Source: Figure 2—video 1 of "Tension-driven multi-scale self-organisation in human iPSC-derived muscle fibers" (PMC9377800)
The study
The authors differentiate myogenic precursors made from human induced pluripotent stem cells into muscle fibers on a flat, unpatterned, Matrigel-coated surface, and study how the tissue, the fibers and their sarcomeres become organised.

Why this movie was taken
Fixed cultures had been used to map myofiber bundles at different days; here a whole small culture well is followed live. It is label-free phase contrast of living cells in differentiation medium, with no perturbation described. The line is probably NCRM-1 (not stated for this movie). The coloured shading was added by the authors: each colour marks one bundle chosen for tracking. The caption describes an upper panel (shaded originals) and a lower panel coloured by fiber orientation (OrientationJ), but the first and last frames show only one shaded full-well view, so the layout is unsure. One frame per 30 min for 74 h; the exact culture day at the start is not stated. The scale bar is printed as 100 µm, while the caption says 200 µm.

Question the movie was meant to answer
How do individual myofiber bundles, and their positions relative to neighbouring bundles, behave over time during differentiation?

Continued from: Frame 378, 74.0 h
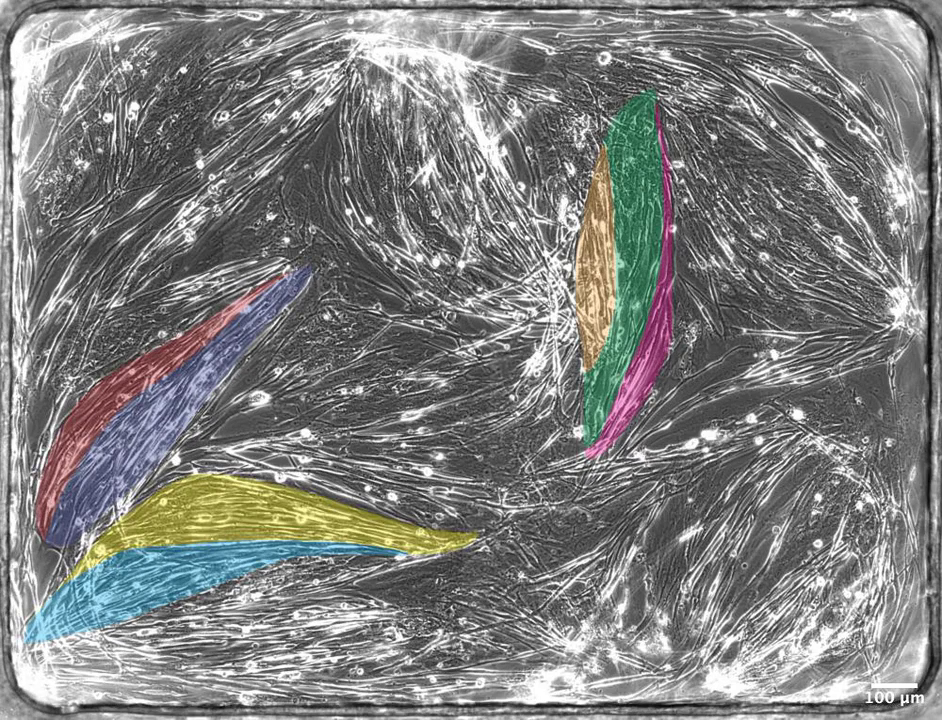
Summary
Human muscle fibers organise without a template, probably because contractile pull between anchored ends aligns and gathers them. In primary myoblast cultures, contractility and fusion-driven myotube growth both support such ordering (PMC13594122). At the start, the left diagonal pair and the central trio met largely end to end, and the arched bundle and the one beneath it were separate. By 24.5 h on the frame clock they overlapped or nearly touched. By 48.0 h both left sets were long side-by-side spindles, and by 71.5 h the central trio was too. The left pair roughly doubled in length and its lower-left member turned by about 13 degrees into line. Only the groups' broad locations and neighbours persisted.

Meanwhile, fibers gathered into a bright upper cord (mainly 25 to 37 h) joined by a V (about 37 h), converged on a point at the right wall (from about 45 h), and buckled beside the central junction (about 46 to 57 h). Tension was never measured.

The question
Bundles do not stay fixed: neighbouring ones lengthen, turn, shift along one another and align laterally into larger bundles. The shaded views at 0, 24.5, 48.0 and 71.5 h show this best. The left pair changes from tip-to-tip, through overlapping tips, to nearly full side contact; the arched bundle and the one beneath it close their gap; and the right-hand central bundle extends up along the middle bundle's side.

The movie answers clearly that relative positions change, and partly how. Sliding, tip extension, fusion and recruitment of fibers remain possible, because single fibers cannot be followed throughout and identity rests on the authors' tracking. Seven chosen bundles in one well cannot show how general this is.

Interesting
First, the lengthening is large but uneven: the left pair doubles, three others grow by about half to three quarters, the arched bundle by a quarter, and the left-hand central bundle not at all while it thins. Existing fibers may grow, as a single myotube does within a day in another movie of this study, or staggered fibers may slide and join. I am confident of the longer outlines, unsure of the mechanism. Sparse membrane and nuclear labels, with fusion blocked after bundles form, could separate these.

Second, a bright convergence point forms at the right wall, absent at 0 h, visible by about 45 h and brightest after 66 h. It may be a shared anchor that strengthens under pull, although cell accumulation could contribute. I am fairly confident it is new, less so that it bears load. Laser cutting, traction measurements and adhesion-protein staining would test this.

Third, fibers beside the central junction buckle by 50.0 h while neighbouring bundles stay straight. Local failure may be contained by load sharing. I am moderately confident of the loss of straightness, but its cause is inferred; another movie of the study shows that a striated fiber's end can retract within 4 h. Cutting selected tips while tracking neighbours, with and without myosin inhibition, would test it.

